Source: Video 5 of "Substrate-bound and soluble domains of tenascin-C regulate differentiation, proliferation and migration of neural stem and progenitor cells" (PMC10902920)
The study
The authors grow neural stem/progenitor cells (NSPCs) from the cortex of embryonic day 13 NMRI mice as neurospheres, dissociate them, and test how fibronectin type III domains of the matrix protein tenascin-C, coated on the dish or dissolved in the medium, affect differentiation, proliferation and migration.

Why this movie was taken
It is the untreated control for the coated-domain series. Cells sit on poly-L-ornithine alone, with no tenascin-C domain, in medium with EGF, FGF2 and heparin (proliferation conditions). Single-panel transmitted-light time-lapse, no fluorescence; the green line is a drawn overlay marking a manually tracked cell's path. Imaging began 2 h after seeding, one picture every 6 min for 96 h. The file has 961 frames but only about 481 distinct, so the true step between distinct images is unsure. Tracking used 0.645 µm per pixel; whether this holds for the 540 x 432 file is unsure. No clock or scale bar is visible.

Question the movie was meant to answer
How do NSPCs move on the control substrate over four days, and how far?

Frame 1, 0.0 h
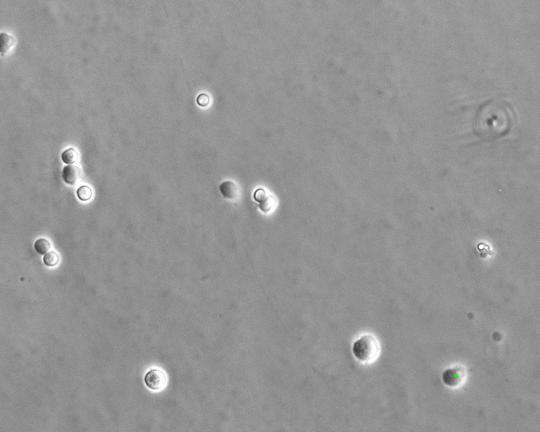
These are neural stem/progenitor cells from embryonic day 13 mouse cortex, a population rich in radial glia-like cells that normally divide near the ventricle and extend long processes through the tissue. Here they have been separated from their neurosphere neighbours. EGF and FGF2 act through receptor tyrosine kinases to keep such cells cycling and can also promote motility, while heparin helps FGF2 engage its receptor. Poly-L-ornithine holds cells mainly by charge, since the polycation attracts their negatively charged surface. It offers no specific integrin ligand, so any firmer traction probably depends on matrix the cells secrete or on adsorbed proteins. The control asks how far cells move with this generic adhesion, as a baseline for the tenascin-C domains.

Two hours after seeding, the cells have settled but barely spread: nearly all are compact and rounded, many with bright phase halos, and none shows a clear process or leading edge. The tracked cell is equally round, and its track is still a single point. Several cells sit singly, others in pairs or a row of three, which could be incomplete dissociation, chance contact or recent division. Cell size varies, perhaps with cell-cycle stage or health. One small, irregular, refractile cluster is probably a dying cell or debris. Viability and movement cannot be judged from one frame.

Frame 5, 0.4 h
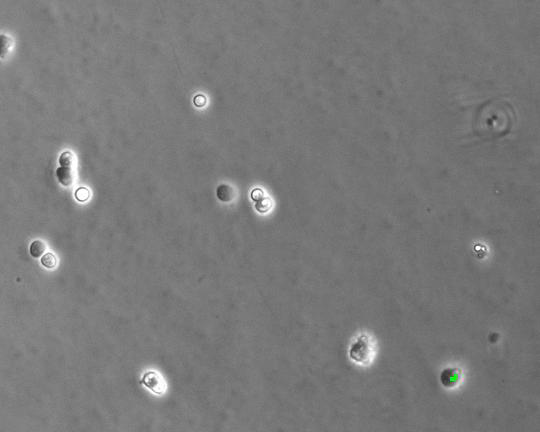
A few cells are starting to remodel their surfaces, but none is yet migrating. The large cell beside the tracked one changes most: its smooth outline first turns very refractile, then within minutes becomes lumpy and ragged. Such speed suggests a change in the actin cortex and its attachment to the membrane, with blebs or ruffles pushing out. This could be early exploration of the substrate, contractile activity around division, or the start of death; whether it later spreads, splits or shrinks should decide.

The large single cell farther away loses its round shape, becoming oval with a small point at one side. It stays tall and bright, so this may be a rounded mitotic cell lengthening along its spindle rather than a cell flattening behind a leading edge. A local actin-driven protrusion is the other reading; a cleavage furrow would separate them.

The tracked cell stays round, and its tiny track largely matches a shift shared by its neighbours and the specks on the dish, so stage drift explains most of it. Most other cells remain compact, showing that responses to this coating are not synchronous.

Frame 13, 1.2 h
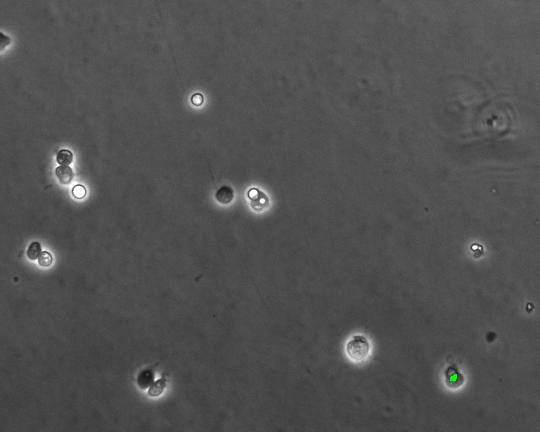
The large single cell has probably divided. Its bright oval body becomes two touching bodies by 0.6-0.7 h, and both persist at 1.2 h. That is the speed expected of cytokinesis, when an actomyosin ring pinches the cell in two, and division would fit the EGF and FGF2 in the medium. Chromosomes cannot be seen, so two stacked cells sliding apart remains possible. One presumed daughter is smooth and dark, the other paler with a ragged edge and fine projections. This may reflect different height or spreading, and does not by itself show different fates.

The ragged large cell rounds up smoothly again without splitting or shrinking. Its surface activity is thus reversible so far, which settles neither survival nor early death. The tracked cell turns lumpy, with a small bulge on one side, but its track remains a tiny knot: it is remodelling its surface without yet migrating.

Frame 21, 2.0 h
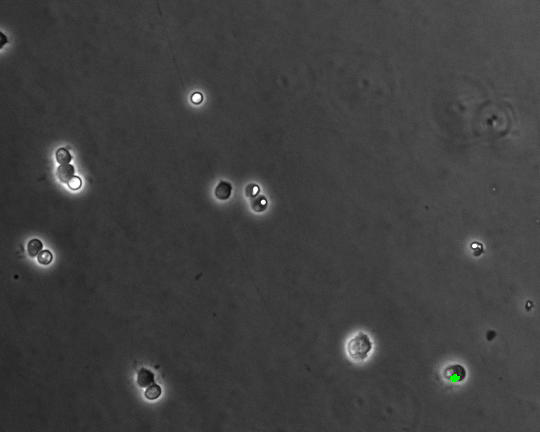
The cells are now settling against one another rather than crawling across the dish. In the left-hand trio, the bright round cell closes a narrow gap and ends pressed against its neighbour, moving more than the shared drift. It shows no leading edge, so it was probably drawn in by the neighbour, perhaps through a fine protrusion or cadherin contacts; passive rolling on weak adhesion is also possible.

The central pair is probably dying. Its lower cell already carries one sharp refractile spot, and between 1.6 and 2.0 h the bright contents of the upper cell draw together into a similar spot while the rest of its body turns dark. The shrinkage opens the overlap, so two separate outlines appear; no cell slid down and no division is needed to explain them. Loss of phase brightness with one dense remnant inside fits cytoplasm leaking out around condensed material, although the death pathway cannot be told without a marker.

The ragged presumed daughter retracts its projections, rounds up and swings around its sister while staying in contact, so that asymmetry was transient. The large cell turns lumpy again, consistent with repeated cortical activity. The tracked cell loses its bulge and becomes oval, but its track stays a knot: shape change still yields no net migration.

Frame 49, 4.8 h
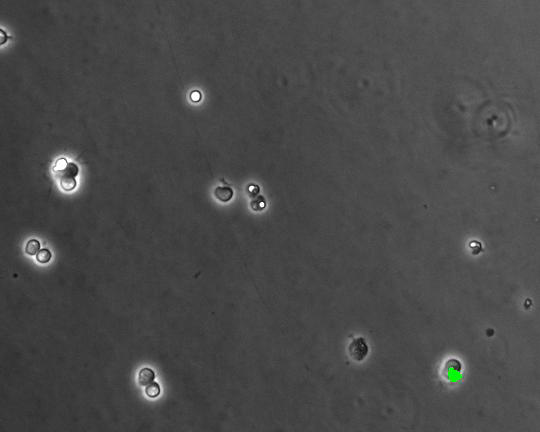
The large cell beside the tracked one has probably died. It stays bright and rounded, with a highly refractile spot on one side, until 3.9 h. By 4.3 h it has abruptly become smaller, dark and granular with specks at its edge, and it remains so at 4.8 h. Phase brightness reflects a tall, protein-dense cell body, so sudden loss with shrinkage suggests membrane rupture and leakage of cytoplasm. Spreading would also darken it but should widen it. Its earlier, reversible surface blebbing was therefore more likely a prelude to death, whether apoptotic or from dissociation damage.

The survivors probe without travelling. The tracked cell and the lower pair put out fine, short-lived projections in changing directions, probably actin-based, and the pair has retracted them by 4.8 h. Such protrusions probably find too little firm anchorage on the polycation to pull the body along, so the track is still a knot. The trio instead compacts from a row into a cluster, as cell-cell adhesion outcompeting substrate grip would produce.

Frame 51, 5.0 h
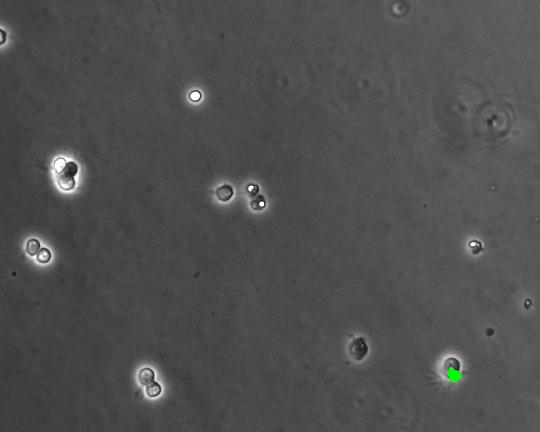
The living cells keep throwing out fine protrusions and withdrawing them within minutes, so their actin machinery is active but has no stable front. The single cell in the centre shows this best: at 4.8 h its upper side is flattened under a ragged projection, and by 5.0 h that projection is gone, the body is round again, and a short, fine one points out to the side. The tracked cell now has hair-like projections fanning out on both sides, probably filopodia or retraction fibres. Opposed pulls of this kind would roughly cancel, which fits a track that is still a knot.

In the trio, the lower cell stretches up against its darker neighbour and the border between them blurs, so compaction continues, through adhesion or partial overlap. The third member is now rounder and much brighter than the other two, denser or taller than before, which could be mitotic rounding or condensation before death.

The large dark granular cell does not change at all, which supports death. The neighbouring central pair, each cell still holding its single refractile spot, is equally still, as expected if both had died by 2.0 h.

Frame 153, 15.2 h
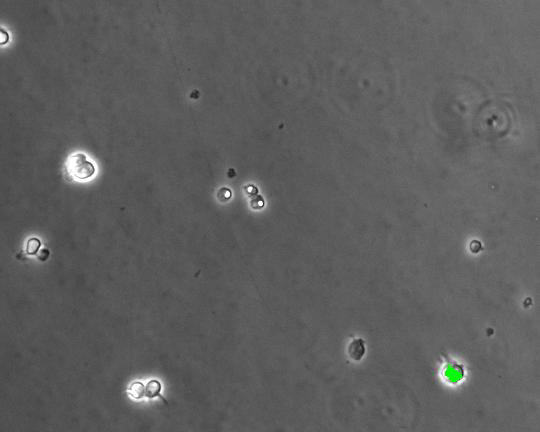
Cells are dying one after another, in contact as well as alone. The trio loses a member early: its very bright round cell stays refractile until 5.4 h, and by 5.6 h it is a small dark, granular remnant, which the two survivors then drag along their rim. In the pair below, one cell turns round and very bright by about 7-8 h, then collapses between 11 and 11.8 h; the isolated bright cell above does the same between 14.4 and 15.2 h. Condensation followed by sudden loss of refractility fits apoptosis ending in membrane rupture, though the pathway is unproven. The single central cell extends a thread toward the dead pair at 6.0 h, rounds up brightly by 7.6-8.0 h, then darkens around a bright spot by 8.4-8.6 h and never moves again.

The survivors remain dynamic. The dead cell's partner elongates and extends a process with a dark, flattened end. The trio's two living cells press together, then show as two bodies again near 14.8 h. The lower pair stacks into one bright sphere around 14.2-14.8 h and reopens by 15.2 h, one cell sending out a distinct process. The tracked cell shifts its protrusions from side to side, but its track stays confined: motile machinery without persistent polarity.

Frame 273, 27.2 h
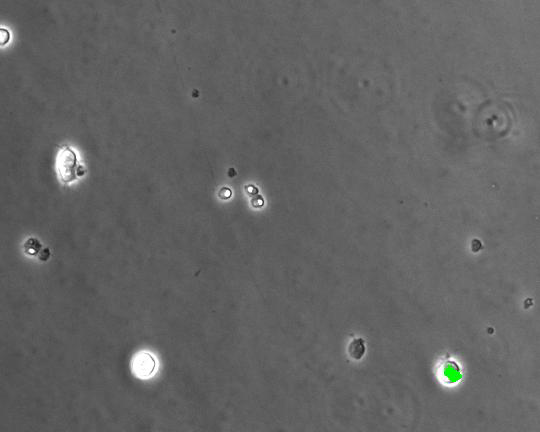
Death keeps thinning the population, while the surviving groups turn and compact rather than migrate. The dead cell's elongated partner keeps its process until at least 21.2 h, rounds up with thin fibres left behind at 22 h, and by 23.2 h is a dark granular body with a refractile spot. The small isolated cell on the far side darkens by 25.2 h, probably also dying. In the former trio, one of the two remaining large bodies darkens around a refractile spot from about 18 h and looks granular at 20.6-21.4 h, but two smooth, bright outlines are back by 21.6 h. That looked like death and may instead be the older corpse passing under or over living cells. A small dark remnant emerges at the side at 21.8 h and still clings there at 27.2 h, probably the member that died at 5.6 h.

The lower pair repeatedly swings between side-by-side and end-to-end, probably pulled by its changing processes and held by cell-cell adhesion. By 24.4 h its boundary is obscured, and by 27.2 h it is one smooth, bright sphere without processes. Tight stacking is likely; engulfment, fusion or mitotic rounding of one cell over the other remain possible. The tracked cell also rounds up with fewer projections, its track still confined.

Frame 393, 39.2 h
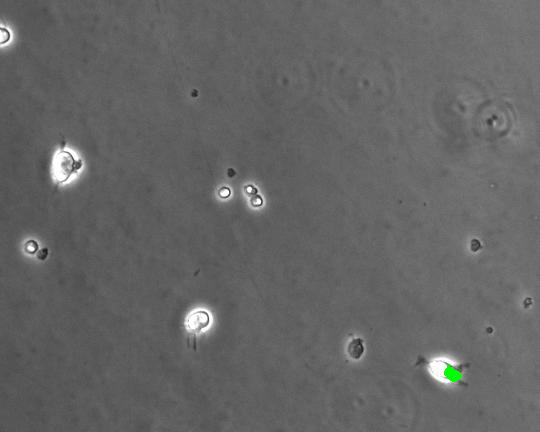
One member of the lower pair dies, and the survivor then makes the clearest net movement of a living cell so far. The smooth sphere opens into two touching bodies by 33.2 h, which argues against fusion or lasting engulfment and supports stacking, though late division remains possible. By 35.2 h one is bright and the other apparently a dark, smeared remnant, probably lysed; by 37.2 h the remnant is gone from view, perhaps detached.

The survivor moves away by about two body diameters between 35.2 and 39.2 h while fixed dead cells keep their places. Fine parallel strands point back along its path at 39.2 h, probably retraction fibres still attached to the substrate. Losing its partner may have removed an opposing pull, but the timing alone cannot show cause.

The tracked cell regrows processes by 31–33 h and becomes a spindle with branched tips at both ends. Opposed anchorage probably limits it to a slight shift.

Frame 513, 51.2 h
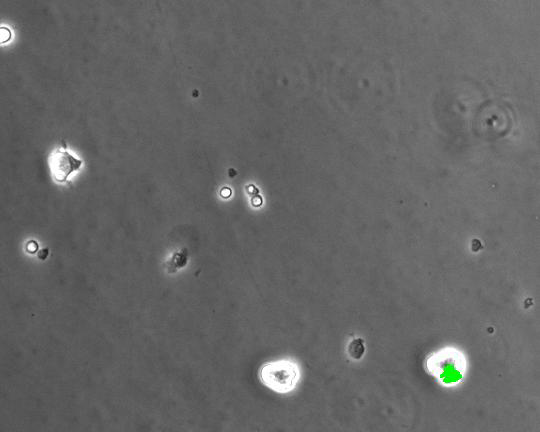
Migration, death and aggregation meet here. The migrating survivor turns back to one side and then upward, advancing about three more body lengths until 45.2 h with a dark, ragged, flattened edge, probably a spread lamella. It then stops, rounds up smooth and very bright by 47.6 h, sheds granular blebs at 48.4 h, and between 48.8 and 49.2 h collapses into granular debris beside a pale round bleb. Rounding and blebbing before rupture favour apoptosis that ends in membrane failure, though primary necrosis is not excluded. Motility therefore did not ensure survival.

The tracked cell, still a single cell with fine processes, gains a partner from outside. A smooth, round, larger body enters from below at 43.6 h, lies close by at 44.0 h, where the tracked cell extends fine strands toward it, and is joined to it by 44.2 h. The later large, lobed outline is this aggregate, so its growth is not evidence of division. Other work found that neural progenitors touching for about 5 s, by membrane or filopodia, adhere irreversibly, and that removing calcium blocks it (PMC3367915), consistent with cadherin-type bonds. The track remains confined, so joining did not by itself start travel.

Another large, bright cluster enters from below, mostly between 49.2 and 51.2 h. Without visible processes, it may be rolling or drifting on weak adhesion. The former trio forms a triangular lamella-like extension, so its dark side structure is partly living protrusion.

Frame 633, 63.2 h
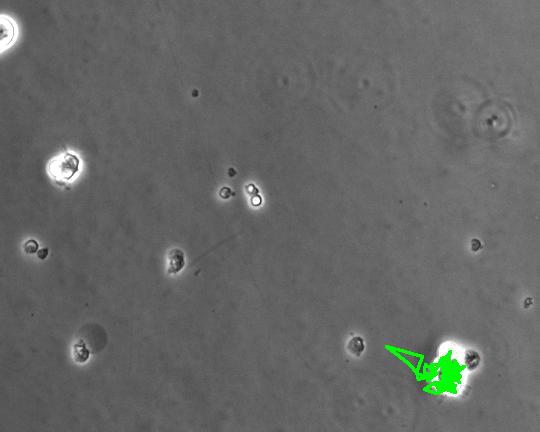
Aggregation now builds multicellular groups faster than any cell travels alone, and the groups begin to move as units. The visiting cluster carries fine projections, so it is not merely rolling. It brushes the large dead cell near the tracked group at 55.2-55.4 h, passes out of view below, and at 56.4 h round bodies, probably the same cluster, come back from below and join the tracked group. Members then rearrange and spread a dark, branched lamella by 61.2 h. At 62.6 h the whole group swings over toward the large dead cell, then returns by 63.2 h, compact and with a dark granular, probably dead cell at its side. The abrupt out-and-back excursion of the track follows this movement, so no switch of tracked cell is needed; an anchored process or cell-cell tension could pull the group back.

Farther away, two visiting clusters touch at 60.6 h and are one mass by 61.0 h, a second case of growth by joining. It leaves behind a bright round cell at 62.4 h, which by 62.6 h has become a granular body with a large pale bleb, resembling the earlier lysis. The bright single cell beside the central pair goes dark by 53.2 h, consistent with late membrane failure. The former trio withdraws its lamella and stays put.

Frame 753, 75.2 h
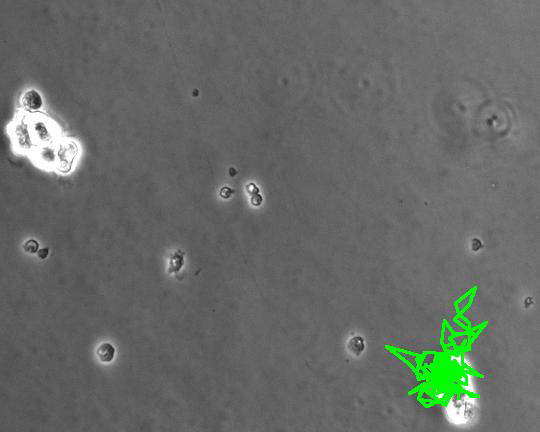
The survivors now behave like small, mobile neurospheres, held together by cell-cell adhesion while their grip on the polycation stays weak. The tracked cluster makes its farthest excursion here: between 63.4 and 64.4 h it moves as a whole about five initial cell diameters up from where the cell began, and by 64.8 h it is back over its old ground with a thin straight strand trailing behind, probably a retraction fibre. It then shifts left by 65.2 h, right by 67.2 h, and back and upward by 71.2 h. A granular, probably dead cell appears on changing sides of it, suggesting that the cluster rotates and carries this corpse along. Fine projections suggest active pulling, but direction keeps reversing, so the large excursions add path length with little net displacement.

A larger cluster appears at the margin near the former trio by 73.2 h. It is still separate from the trio at 74.8 h and joined to it by 75.0 h, so growth here is at least partly aggregation; division cannot be resolved. Until that contact the trio has not left its place since about 27 h. Other clusters visit briefly and leave.

The lower cell of the central pair loses refractility between 69.2 and 71.2 h, probably late membrane failure. The blebbed corpse shifts and loses its bleb around the times clusters pass, perhaps dislodged by them.

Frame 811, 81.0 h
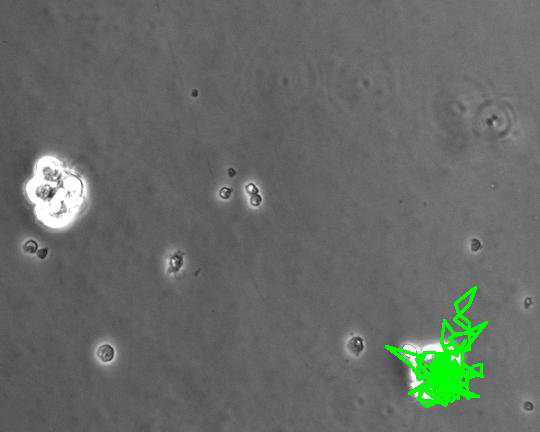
The cluster built from the former trio and the newcomer now behaves as one unit, which supports a stable merger. Its elongated row rounds up by 76.2 h, then the cells keep changing places, as expected when cell-cell adhesion and cortical tension outweigh grip on the polycation. Fine projections at 76.2-77.1 h and longer processes with flattened tips at 77.4 h suggest active pulling. Round, bright cells bulge from its edge at 76.2 and 78.1 h, perhaps rounding for mitosis, but no cleavage is resolved.

The cluster moves back and forth and ends shifted toward the dead pair below by 81.0 h, yet it has not lost its anchorage. When it swings away at 79.8 h, a thin strand runs back from it to a small splayed end at the very place where the trio had sat for two days, and by 80.2 h the cluster covers that place again. Probably a cell of the old trio keeps its substrate contact while the newly joined mass moves around it. A dark granular cell, probably dead, lies free beside the cluster at 77 h, is carried to its other side by 77.8 h and is gone by 78.2 h, so it was probably floating.

The tracked cluster also keeps reversing around its old territory, adding little net distance. A small dark cell beside it at 81.0 h may have been shed. The isolated corpses stay fixed, which argues against general flow moving everything, although loosely attached clusters could still be pushed.

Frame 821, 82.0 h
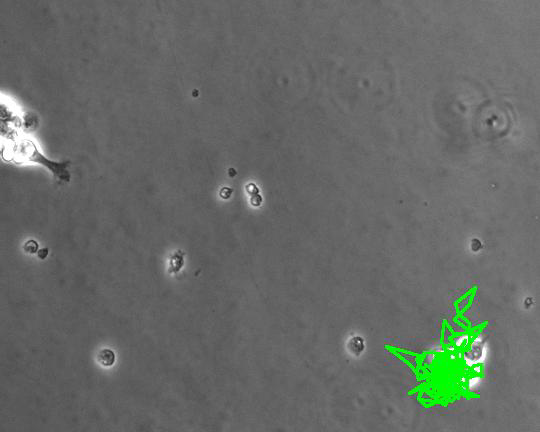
The cluster built from the former trio swings on an adhesive foot planted where the trio had long sat. At 81.2 h a cell at its edge extends a dark, fan-shaped lamella with filopodia-like projections there, far broader than the splayed strand seen at 79.8 h. The cluster covers the spot at 81.6 h, and the fan reappears at almost the same place at 81.8 and 82.0 h while the bulk swings away. The stalk is longer and thinner at 82.0 h, as if stretched under tension.

Most likely one spread foot stays attached, and actomyosin contraction in its stalk reels the cluster in before it relaxes or the mass pulls away. Repeated retraction and respreading is possible, because the foot is hidden when covered. Such tethering could explain fast, large excursions with little net travel, perhaps including those of the tracked cluster, which again crosses its territory and reverses.

The small dark cell possibly shed near the tracked cluster is gone by 81.2 h, recaptured or floated away.

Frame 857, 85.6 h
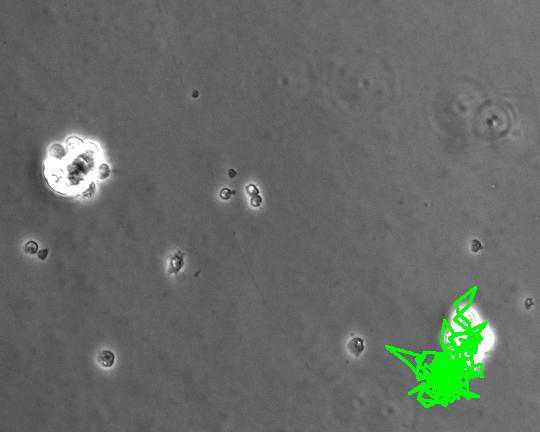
The former trio's cluster remains elastically tethered, and the new sequence strengthens that interpretation. By 82.6 h most of it lies out of view, and the stalk has drawn out longer than a cluster's width while its spread foot stays in place. By 83.2 h the stalk is gone and the cluster has returned, crossing to the foot's other side. Actomyosin contraction, probably aided by elastic recoil, could reel it in, although passive pushing might contribute.

The cluster then swings around the same spot and rounds up by 85.6 h, as cell-cell adhesion and cortical tension reshape it. It also sheds a dead cell: a granular body with a refractile spot and a large, pale bleb clings to its edge at 83.2 h, lies free at 83.6 h and is gone by 84.0 h, as if membrane rupture had ended its adhesion. Dark, round cells, some with refractile spots, keep changing position along the edge, indicating rotation or rearrangement; some are probably dying too. Fine projections reappear at 84.4 h, so probing continues, but the foot is now hidden and its persistence unproven.

The tracked cluster also puts out fine projections and shuttles back and forth, ending over territory it had visited before. The isolated corpses stay fixed.

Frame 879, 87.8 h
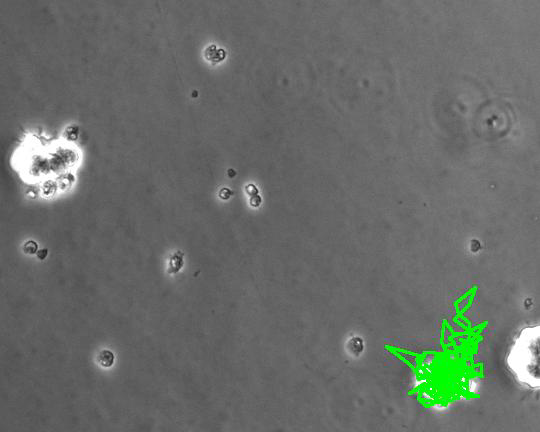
The former trio's cluster keeps reshaping and carries what are probably dying cells at its rim. It stretches along one diagonal at 86.3 h, compacts by 87.1 h, lengthens along the other at 87.4 h and ends about half a diameter farther left. Cell-cell adhesion holds it together while cells exchange places. Some rim cells are now granular with refractile spots, favouring death over a mere height difference. A granular clump, free by 87.4 h and farther away by 87.8 h, may have been shed or drifted in.

A dim, fan-like patch lies against the cluster's right side at 87.1 and 87.4 h, then is no longer visible as the body shifts left. It may be a briefly spread lamella or a flattened rim cell. It lies more than a cell diameter from the older foot, whose own site stays covered by the cluster, so its loss says nothing about whether that anchor persists.

The tracked cluster moves down, then right, left and back to centre, again cancelling its displacement. A large, compact cluster enters nearby by 87.8 h; contact is not yet visible.

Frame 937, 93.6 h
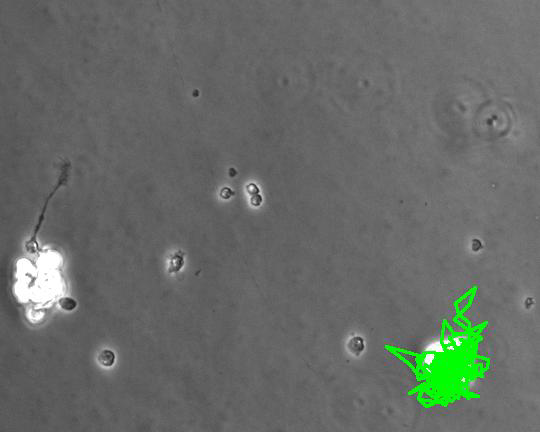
The former trio's cluster is held on a long, living tether. Its dark, fringed foot stays in essentially the same place from 88.8 to 93.6 h, within about half a cell diameter of where the foot stood at 81-83 h and where the trio sat before. As most of the cluster swings out of view, a bright body, probably one or a few cells, remains beside the foot at 90.7-91.7 h, joined to the rest by a drawn-out stalk. By 92.6 h that body has left, probably translocating or being hauled along the stalk. The stalk is then thin and beaded, as a stretched process with little cytoplasm would be, and by 93.6 h the cluster has returned on a shorter stalk. Actomyosin contraction and elastic recoil could drive this return.

The stalk sweeps across the dead pair, and a fine strand links the pair to it near 92.2-92.8 h. By 93.6 h the cluster lies against the pair and hides its darker member, so whether that corpse has been moved cannot be told. The separate dark oval cell at the cluster's rim need not be the same one.

The tracked cluster swings right by 90.7 h, then back. The visiting cluster is gone by 88.8 h with no merger seen, and the shed clump has also gone.

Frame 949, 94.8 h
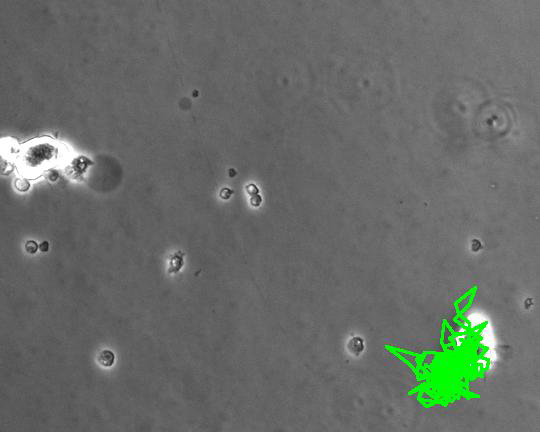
The former trio's cluster swings right around its foot on a contractile, extensible tether. Between 93.6 and 93.8 h the stalk shortens and thickens as the mass approaches, as actomyosin contraction with elastic recoil would produce. The cluster passes the foot by 94.0 h and by 94.4 h hangs beyond it on a redrawn stalk, with the foot almost where it was. By 94.6 h it is back over that area, then swings left; the foot is now hidden.

A granular rim cell carries a large, pale, smooth bleb from 94.4 h, suggesting membrane detachment and swelling late in death. Cell-cell adhesion still carries it with the cluster. A dark oval cell comes free by 94.0 h and travels far within minutes, so it was probably floating. The dead pair is uncovered again with its cells rearranged: the darker one, formerly below its partner, lies above it at 94.0 h and beside it by 94.4 h. The passing cluster therefore pushed or pulled this corpse round its partner, which shows that these groups exert real force on loosely held neighbours.

The tracked cluster circles from the lower edge to the right of its territory, with fine projections at 94.8 h.

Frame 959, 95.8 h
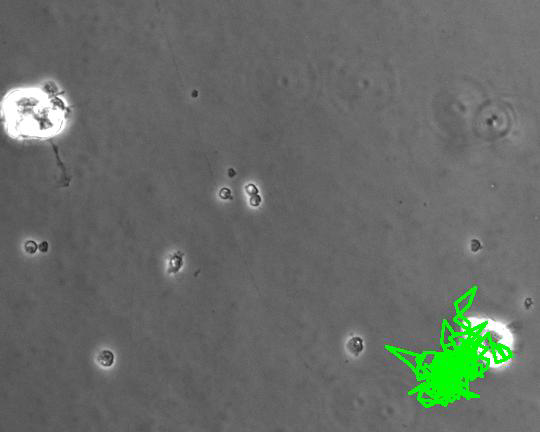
The former trio's cluster now appears to use two feet in turn. One stays near the same spot, just visible at the cluster's edge at 95.0 h, hidden at 95.1 h, then re-exposed at 95.5 h. Another spreads upward at 95.1 h and lies farther up and left by 95.5 h. By 95.8 h the mass covers that second site, while the lower foot trails on a thin, stretched stalk. Actomyosin pulling toward the new foot probably hauled it across, so single-foot swinging is too simple, though rolling may contribute. Dark cells pass from the lower rim to the right, then upper right; if the same cells, the cluster is rotating.

The dead, blebbed cell detaches by 95.0 h and is gone by 95.1 h, probably floated off after its adhesion failed.

The tracked cluster makes an excursion right, beyond its old territory, then partly returns by 95.8 h. As four days end, path length still greatly exceeds net displacement, consistent with strong cohesion but weak, unstable anchorage on poly-L-ornithine.

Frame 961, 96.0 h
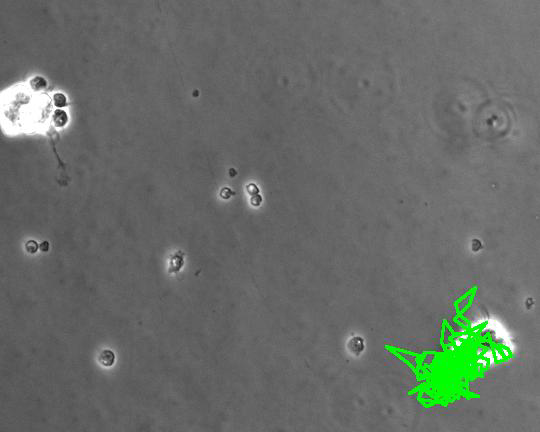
The former trio's cluster remains tethered as the movie ends, and its substrate foot is still active. The mass shifts about a quarter of its width left, while the lower foot holds its place and changes from a narrow, dark hook to a broader, fainter fringe, probably an actin-driven lamella respreading at the stalk's end. A pale loop at the stalk's base could be a separated process or a small bleb.

Three dark, round cells stand out along the cluster's rim, probably exposed by rotation or rearrangement and still held by cell-cell adhesion. They may be dying, although a fine projection beside one means surviving cells cannot be excluded. The second, upper foot seen at 95.1-95.5 h is not visible now, covered by the mass or retracted, so only the older foot is shown to outlast the swing.

The tracked cluster barely moves but probes upward with fine projections, and the isolated corpses stay fixed. On this control coating, survivors end as cohesive, active clusters that travel much but advance little.

